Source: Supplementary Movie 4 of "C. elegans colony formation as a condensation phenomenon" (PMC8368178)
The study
The authors place washed C. elegans on agarose without added bacteria, film them, track individual worms, and compare their movement with a simple mathematical model of how worms join and leave colonies. "Colony" here means a cluster of worms, not the descendants of one founder.

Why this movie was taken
Single worms are hard to follow inside a crowded colony, so a few fluorescent worms (GFP-labelled strain GA631) were mixed with many unlabelled worms (N2 Bristol, from the strain list). Single panel, black background. The orange line marks the colony boundary; the colony is mostly unlabelled worms, which are not drawn individually. The cyan objects are presumably the fluorescent worms (the caption does not name the colour). Unlabelled worms outside the colony are probably not visible either. The developmental stage is not stated for this movie. Axes are in mm, with a field of about 7.4 x 7.4 mm. The printed clock runs from 0 to 1169 s over 95 frames, about 12 s apart if evenly spaced.

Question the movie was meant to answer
How do individual worms move when they are inside the colony and when they are outside it?

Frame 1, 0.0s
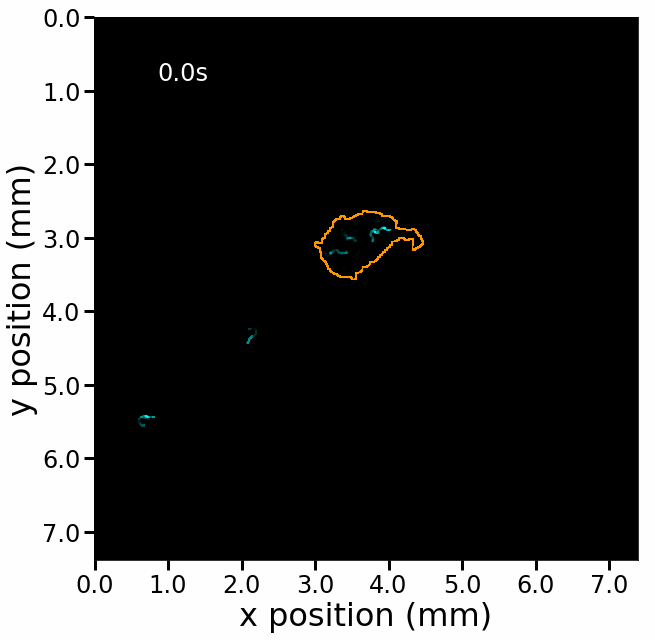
A cluster of C. elegans has already formed by clock zero, so the movie opens on an established colony with possible exchange of members, not on its birth. A crawling worm alternately contracts dorsal and ventral body-wall muscle, sending bends along the body that push against the surface, and it changes course by reversing or turning sharply. On agarose with no added bacteria, worms would be expected to roam in search of food. N2 usually feeds alone, though starved larvae are known to aggregate in other work (PMC4445038).

The colony spans about 1.4 mm, narrow arm included, and is mostly unlabelled worms. GFP picks out roughly three or four members within it, two of them perhaps touching, while two other labelled worms lie well outside, about 1.9 and 3.75 mm from its centre. Strain GA631 carries GFP under the ftn-1 promoter (PMC3449239), a gene expressed mainly in the intestine, so each signal probably outlines a gut and each worm is longer than its bright 0.2–0.4 mm. That suggests larvae rather than millimetre-long adults; dauers in another movie of this study are about 0.45 mm long. Worms inside and outside both hold curved postures, as undulating animals do, but one frame cannot show speed or direction. The arm could be worms joining, leaving or simply protruding.

The test is whether worms slow, turn or stay confined inside the crowd, and whether outsiders join by attraction or by chance encounter.

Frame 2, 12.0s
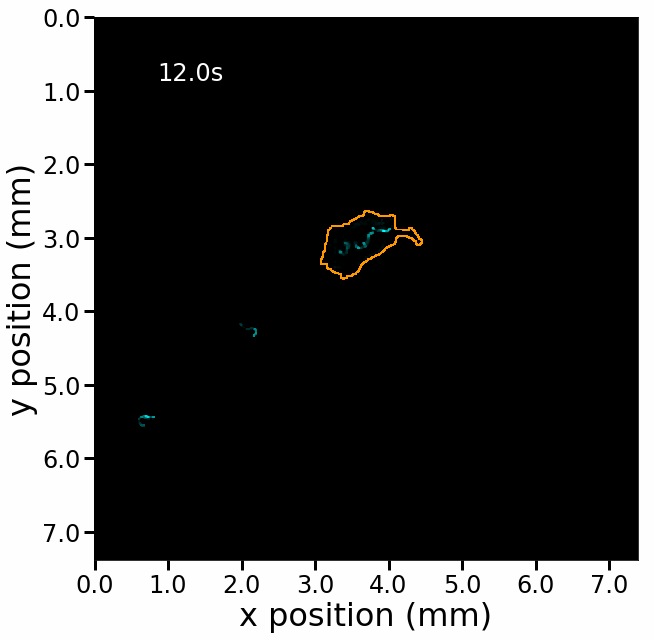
The nearer outsider is crawling, while the farther one is at rest. The crawler slides about 0.13 mm, roughly half its visible length, along the curve its body already occupied: its brighter end trails through the bend where its middle had been, and its dim end leads. Such path-following is expected when muscle waves push against agarose with little slip. Average speed is about 0.01 mm/s, and its distance from the colony barely changes, so there is no sign of attraction yet. Head and tail are not identifiable, so it may be going forward or reversing. The far worm keeps an identical posture, so it is paused, quiescent or perhaps dead.

Inside, labelled worms rebend and shift by roughly 0.1–0.2 mm, so crowding has not immobilised them, though contact makes identities uncertain. None crosses the boundary. The edge opposite the arm retracts slightly, probably as unlabelled members move.

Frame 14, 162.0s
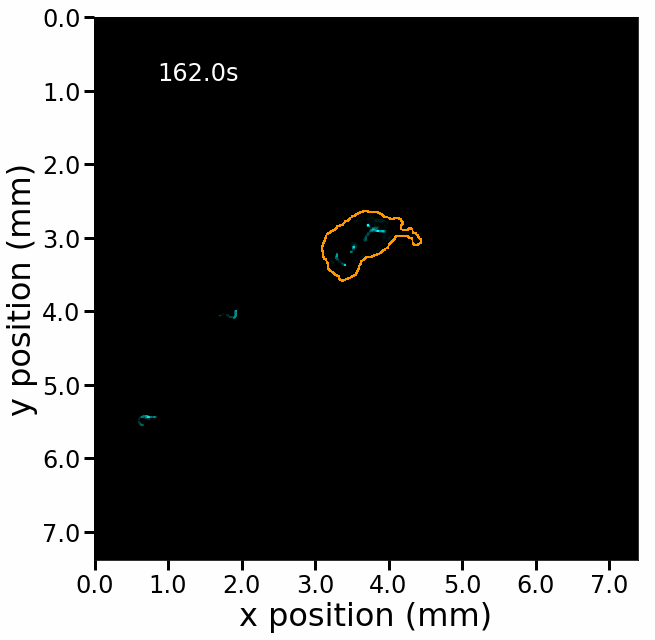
The nearer outsider is switching between run, pause and reversal, so its path folds back rather than heading for the colony. Its dim end leads it about 0.45 mm by 62 s, in uneven steps of roughly 0.003 to 0.016 mm/s that take it about 0.25 mm farther from the colony. It rests until about 87 s, then backtracks in small steps with its bright end leading. By 162 s that end bends sharply onto a new heading, as in the reorientations that break up food search in other work. Backtracking recovers only part of the lost ground, so attraction remains unsupported. The far worm barely moves for 150 s, making a brief pause unlikely; it is quiescent, trapped or dead.

Inside, two behaviours coexist: the touching pair beside the arm's base stays almost in place, while one or two others at the far end of the colony reposition by 0.1–0.2 mm, one dimming for a while, perhaps under neighbours. No labelled worm crosses the boundary. The lower flank indents, probably as unlabelled members rearrange. The arm persists, about 0.3 mm long and narrow, which fits an unlabelled worm anchored in the crowd with its free end out; dauers in another movie of this study hang from their colony in this way for minutes.

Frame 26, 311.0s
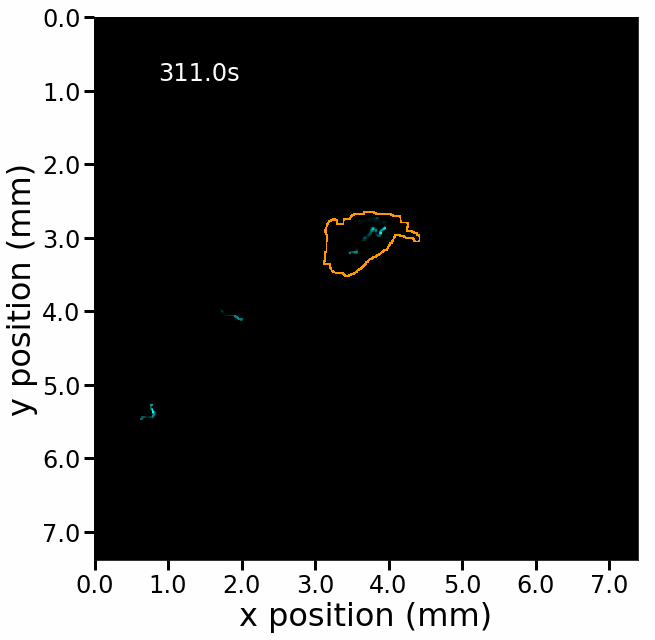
A labelled member has probably left the colony in a fast run. At 162 s one of the two labelled worms at the end away from the arm is still there; by 174 s it is gone, the GFP signal of that region has halved and does not recover by 311 s, and two labelled worms, about 1 and 1.8 mm beyond the lower flank, lie along a straight line leading away. At least one is a passer-by; if the other is the leaver, it covered 1.4–2 mm in 12 s (0.12–0.17 mm/s), as fast as running dauers in another movie of this study. The crossing was not seen. One labelled worm continues along that line at 0.16–0.2 mm/s to 186 s, then leaves view. Others appear near the same side of the field at 249 and 261 s and as a faint signal at 286 s.

The two long-tracked outsiders shuttle instead. The farther one is alive: it unbends, slides about 0.2 mm back along its body line, then returns and bends again, with almost no net travel. The nearer one also shuttles by 0.1–0.2 mm, and its sharp bend simply straightened, so that was not a lasting reorientation. Repeated reversals probably cancel each worm's progress.

Inside, the touching pair and the remaining third member stay within about 0.1 mm from 186 s. Lingering is therefore not unique to the crowd, nor is running barred from it. The arm shortens and returns in place, more likely an outline-detection lapse than departure.

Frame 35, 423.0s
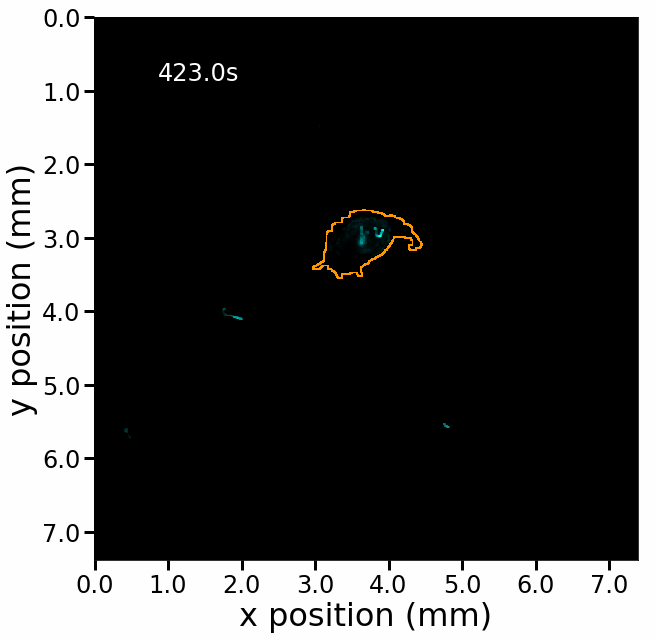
Worms outside the colony switch between lingering and relocating. The farther outsider straightens by 348 s, rebends, and stretches along its body line by 373 s. By 385 s it is gone, leaving only a faint signal about 0.35 mm farther from the colony. If this is the same worm, it moved at least 0.03 mm/s, so its shuttling was a temporary state; the dimming suggests it tilted out of focus, though it may have left a different animal there. The nearer outsider stays put, curling its dim end by 423 s.

A labelled roamer enters from the opposite edge, faint at 373–385 s and clearly in view by 410 s. It then crosses about 1.8 mm to lie below the colony at 423 s. If one animal, it averages about 0.15 mm/s, more than ten times the pace of either lingering worm.

Inside, the pair separates by 361 s: one worm swings into an upright posture, brightest at its lower end, and its neighbour stays bent about 0.3 mm away. The third member lies against the upright one by 373–385 s and then can no longer be told from it, so it has probably slid alongside or beneath. Crowded worms thus turn and exchange contacts without travelling far. None visibly crosses the boundary, whose new spurs are probably unlabelled worms protruding.

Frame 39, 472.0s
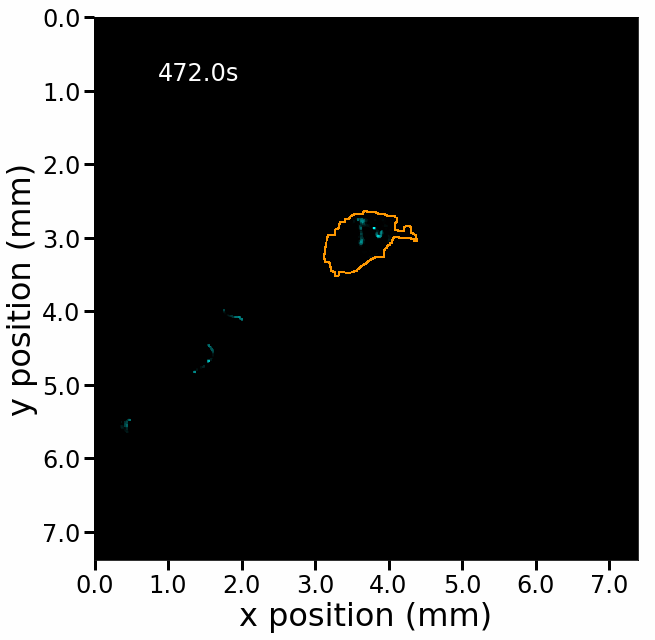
A roaming worm reveals a fast run ending in slow local exploration. The GFP-labelled worm crosses the field below the colony, travelling about 2.1 mm in 12 s (roughly 0.17 mm/s), then slowing to 0.09 and 0.03 mm/s on a smoothly curving, nearly straight course. The first step matches the 0.15 mm/s it showed just before, so one fast individual is likely, and dauers in another movie of this study also run at 0.15–0.2 mm/s. By 460 s it is hooked, and by 472 s its labelled length spans about 0.5 mm along a new heading, probably after a sharp turn, though a second labelled worm could contribute. It passes more than 2 mm from the colony without veering toward it.

The nearer outsider barely travels, bending only its dim end, while the faint worm brightens and shifts slightly, supporting a return to focus. Inside, the labelled members hold station, one probably sliding about 0.1 mm.

The spur opposite the arm vanishes and returns in nearly the same place, so it may be a resting unlabelled worm that is outlined only intermittently rather than worms newly protruding.

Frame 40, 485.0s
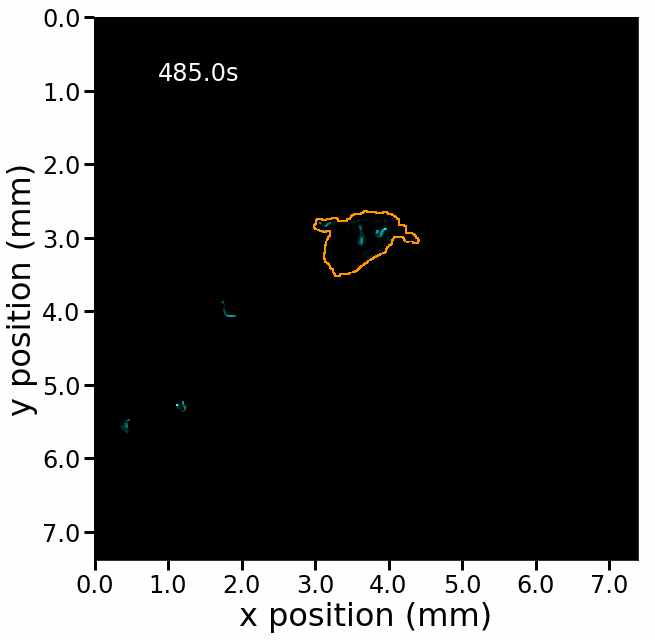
A labelled worm is now at the colony margin, the first caught at the edge itself. It lies in a new lobe on the side away from the arm. The outline probably bulges because it counts a worm still touching the crowd. At the same time, the patch of GFP at the top of the upright body has gone. Departure is therefore the simplest reading: that member, probably the one that had merged with the upright worm, would have crawled roughly 0.45 mm, at about 0.035 mm/s, far faster than its earlier lingering. An arriving worm is possible, but none was visible nearby 13 s earlier. The remaining upright member stays put, while its neighbour swings its bright end about 0.15 mm, so it is bending rather than travelling.

Outside, the roamer, if it is one animal, runs about 0.75 mm farther from the colony (0.06 mm/s) and ends hooked. The nearer outsider shifts only about 0.1 mm, folding into an L, and the faint worm holds still. Lingering and running thus still coexist outside the crowd.

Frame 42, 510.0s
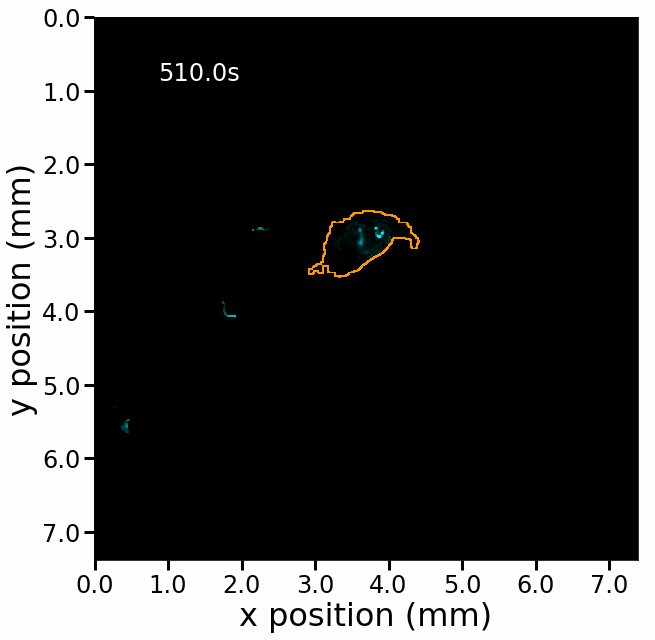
A labelled worm is leaving the colony, which settles the direction left open at 485 s. The worm in the lobe is clear of the boundary by 497 s and about 0.8 mm beyond it by 510 s, having covered roughly 0.5 mm and then 0.4 mm (0.04 to 0.03 mm/s). Its shallow waves and nearly straight path suggest a sustained run. If it is the member missing from beside the upright body, its speed barely changed at the margin, so the crowd did not noticeably hold it back; a switch from lingering to running probably drove the exit. The lobe retracts once it departs. The GFP-free spur on the lower flank is outlined again in the place it held at 423 and 460 s, so it may be the same resting unlabelled worm.

Inside, the upright body stays in place while its neighbour curls. Outside, the nearer outsider and faint worm also linger, but the probable roamer runs another 0.8 mm and then fades, perhaps out of focus or beyond the field. Leaving the colony therefore resembles the run–linger switching seen outside it.

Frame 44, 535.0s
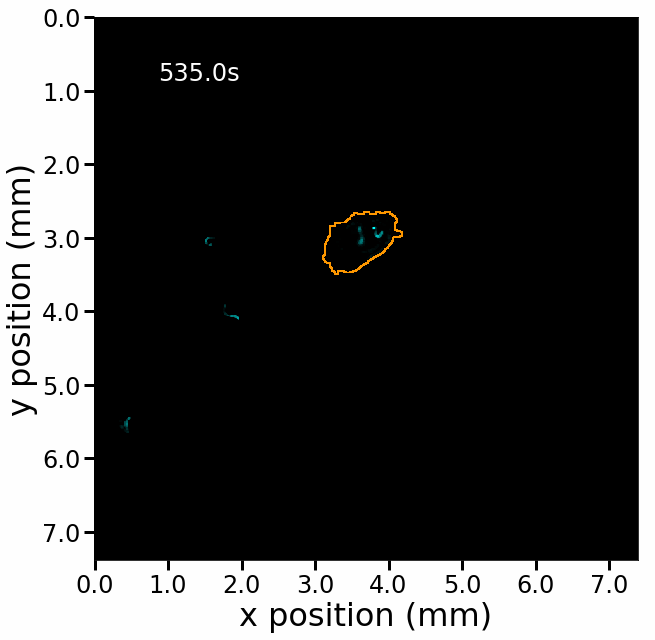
The worm that left the colony now ends its run and begins a turn, switching from roaming to local exploration. It covers about 0.6 mm in the first 12 s (0.05 mm/s), slightly faster than when it crossed the margin. It then shifts only about 0.14 mm (0.01 mm/s) as its shallow wave tightens into a C about 1.5 mm from the colony edge. Strong one-sided muscle contraction probably produces this bend, as in the steep turns that reorient foraging worms in other work, but its new heading is not yet visible. So far it has been neither drawn back nor stopped by contact with another labelled worm.

The two outsiders barely travel; the nearer one only relaxes its L. Inside, the upright body stays put and its neighbour opens its curl. Both thus bend without relocating, whether crowded or alone.

The arm shrinks to a stub as the colony's GFP haze dims, so an outline lapse remains more likely than a departure. The lower-flank spur was gone within 12 s; given its earlier lapses, that does not show a worm moved.

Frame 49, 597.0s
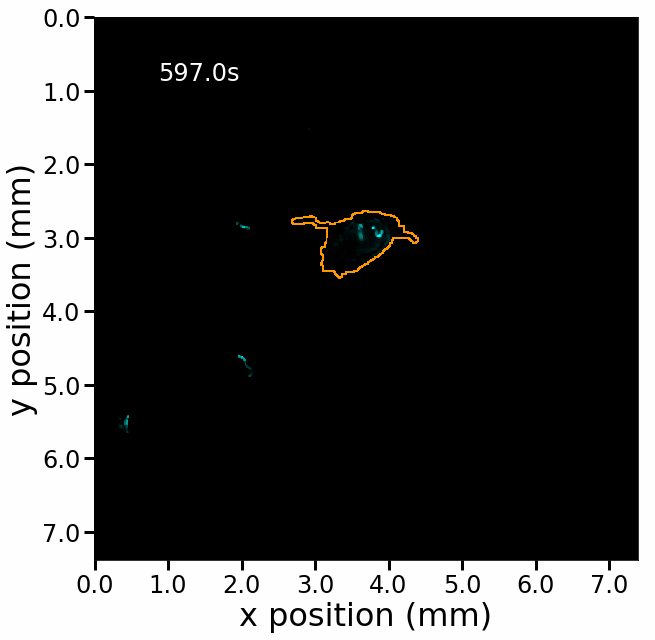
The nearer outsider breaks its long stay with a sharp reorientation, then runs. Its L posture holds until 559 s and has rebent by 572 s. By 584 s its dim end, which had pointed away from the colony, lies on the other side of its bright end. This end-swap suggests a steep, omega-like turn. It then covers about 0.5 mm in 12 s (0.04 mm/s), dim end leading and slightly farther from the colony.

The departed worm has completed its turn but not resumed running: it zigzags at about 0.01–0.025 mm/s, repeatedly changing posture. It drifts net 0.5 mm back toward the colony, to about 1.1 mm from the main edge. Random search could produce this, so it is not yet evidence of attraction.

The two labelled members inside hold station, as does the faint outsider. The arm again disappears and returns as the GFP haze dims and brightens, supporting intermittent outlining. The new projection facing the departed worm carries no GFP; it may be an unlabelled worm joining or leaving, or an outline artefact.

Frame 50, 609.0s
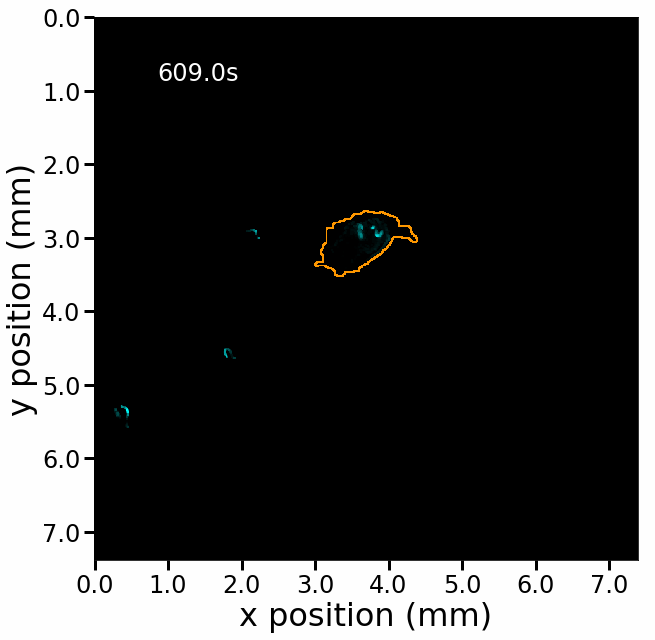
The nearer outsider's run is already over: it reverses and backs roughly one visible body length, about 0.25 mm (0.02 mm/s). Its bright end now leads, and its dim end lies close to where the bright end was. It finishes in a hook. A reversal followed by a tight bend often sets a new heading in foraging worms, but none is visible yet. Its distance from the colony hardly changes.

The worm that left the colony slides about 0.17 mm along its body line (0.014 mm/s), to about 0.9 mm from the main edge. It has kept drifting back but at local-search speed, so chance remains as good an explanation as attraction. The far outsider rouses slightly, shifting about 0.1 mm and arching its bright end.

Inside, both labelled members stay put. The unlabelled projection facing the departed worm has gone; its roughly 12 s loss fits either an unlabelled worm detaching or an outline lapse.

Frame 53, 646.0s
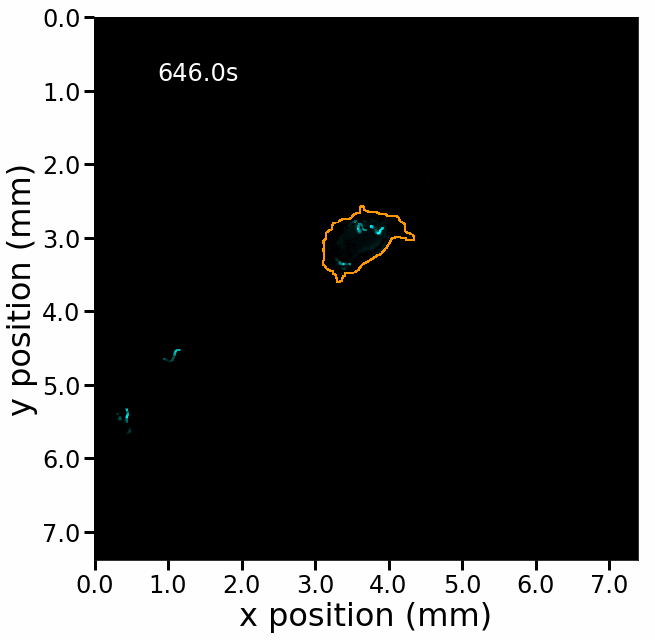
The worm that left the colony has rejoined it, completing an exit and return in about 2.5 minutes. It approaches at 0.025 mm/s, then runs about 0.65 mm in 12 s (0.055 mm/s) to reach the edge by 634 s, where the outline again bulges around a worm touching the crowd. By 646 s it lies inside the boundary and has slowed to about 0.025 mm/s. Contact with neighbours may slow it, but this worm has also slowed spontaneously outside. Its final run was well aimed, yet earlier zigzagging makes chance encounter as plausible as attraction. The other two labelled members rebend without travelling.

The nearer outsider does the opposite. After its reversal it curls tightly at 622 s, uncurls, and runs away from the colony at about 0.04 mm/s by 646 s. That sequence matches the reversal–omega turn used to reorient in other work. Its dim end leads again, so that end is probably the head. The far outsider only flexes in place.

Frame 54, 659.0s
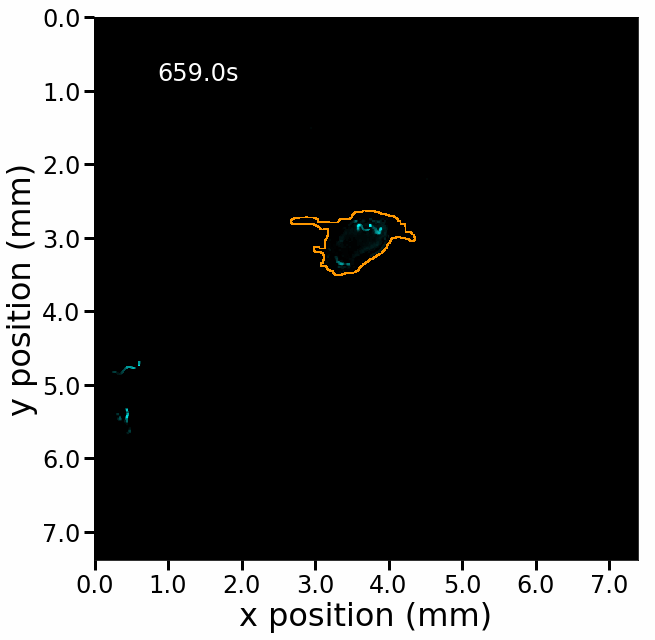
The nearer outsider is in a sustained run away from the colony, holding the heading it set with its omega-like turn. It travels about 0.65 mm in 13 s (0.05 mm/s), dim end still leading, so that end is even more likely to be the front of the gut. Its body stretches into shallow waves as it passes about 0.65 mm from the far outsider, which does not move, and neither visibly responds to the other. Stretched out, its labelled length reaches about 0.4 mm, so the whole worm is probably somewhat longer.

The worm that rejoined the colony has settled: all three labelled members now shift by no more than about 0.1 mm, and one only rebends beside its neighbour. Crowding may help retain it, but worms also linger alone.

A slender, GFP-free projection about 0.45 mm long is outlined on the side away from the arm, ending where one ended at 597 s. Its worm-like shape and return to the same place suggest one resting unlabelled animal, detected only at times, rather than two arrivals.

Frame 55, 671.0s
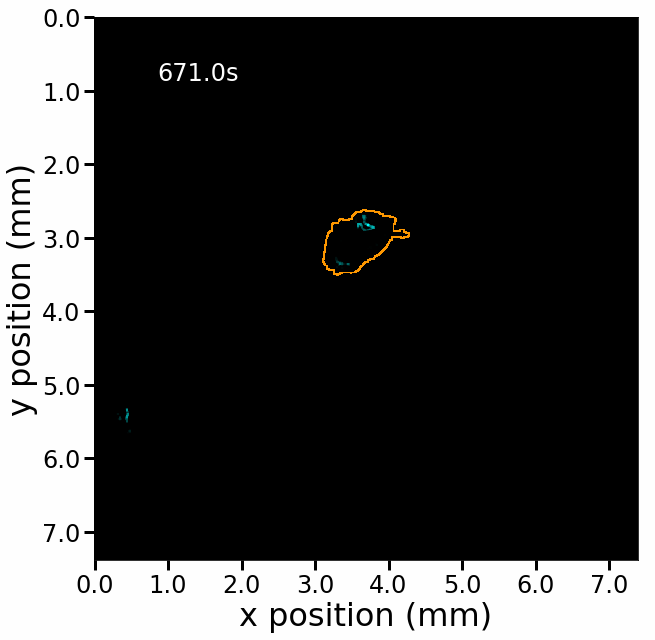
The nearer outsider has probably run out of the filmed area, ending its long local search with a real dispersal away from the colony. At 659 s its trailing end was about 0.6 mm from the edge of the field, and its previous 0.05 mm/s along the same heading would carry the whole body out in 12 s. Loss of focus is possible, but general dimming alone is unlikely because the quiet far outsider, though fainter, remains visible in place.

Inside, two labelled members near the upper margin are now touching or overlapping: one probably shifts about 0.1 mm toward the other, and an upright segment appears where they meet. They are changing posture and contacts without travelling, while the third member stays put.

The slender projection on the side away from the arm has vanished as the colony's GFP haze dims. Since it had returned to the same place before, a detection lapse is likelier than an unlabelled worm detaching, although that remains possible.

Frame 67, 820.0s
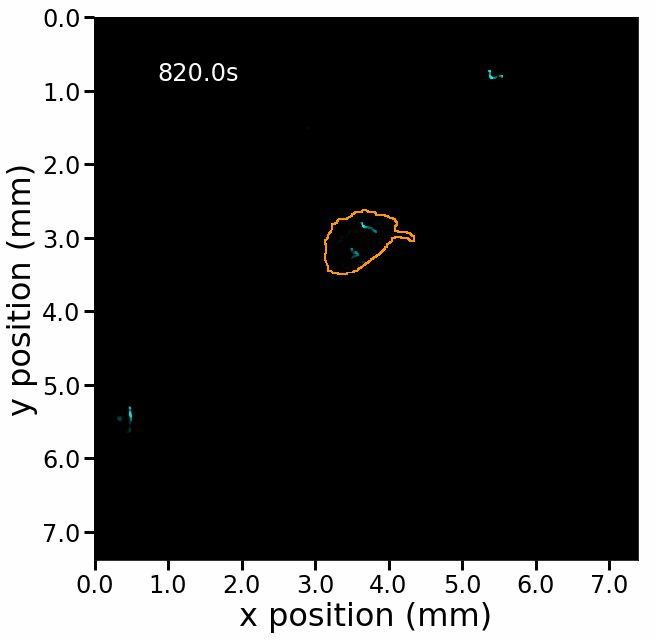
Another labelled worm leaves the colony, after lingering in close contact with a neighbour. At 696 s the upper pair is a compact, blurred knot, perhaps one worm coiling or crossing the other. By 709 s only one body remains there and a GFP-labelled worm lies about 0.6 mm beyond the upper edge, directly above the knot; by 721 s it is about 1.4 mm out. Both steps imply 0.06–0.07 mm/s on one line from the knot, so an exit is far likelier than a passer-by, though the crossing itself falls between frames. Whether this is the worm that left before is unclear.

Outside, it turns sharply by 733 s, drops to about 0.01 mm/s while rebending until 771 s, then runs again at 0.03–0.045 mm/s, reaching about 0.075 mm/s and ending nearly 3 mm from the colony's centre. This repeats run–linger–run switching, with no return so far.

Inside, the upper member hardly moves after 721 s, while the lower one rebends and shifts about 0.2 mm inward. The far outsider slides about 0.15 mm and returns, so sustained lingering still occurs in both settings.

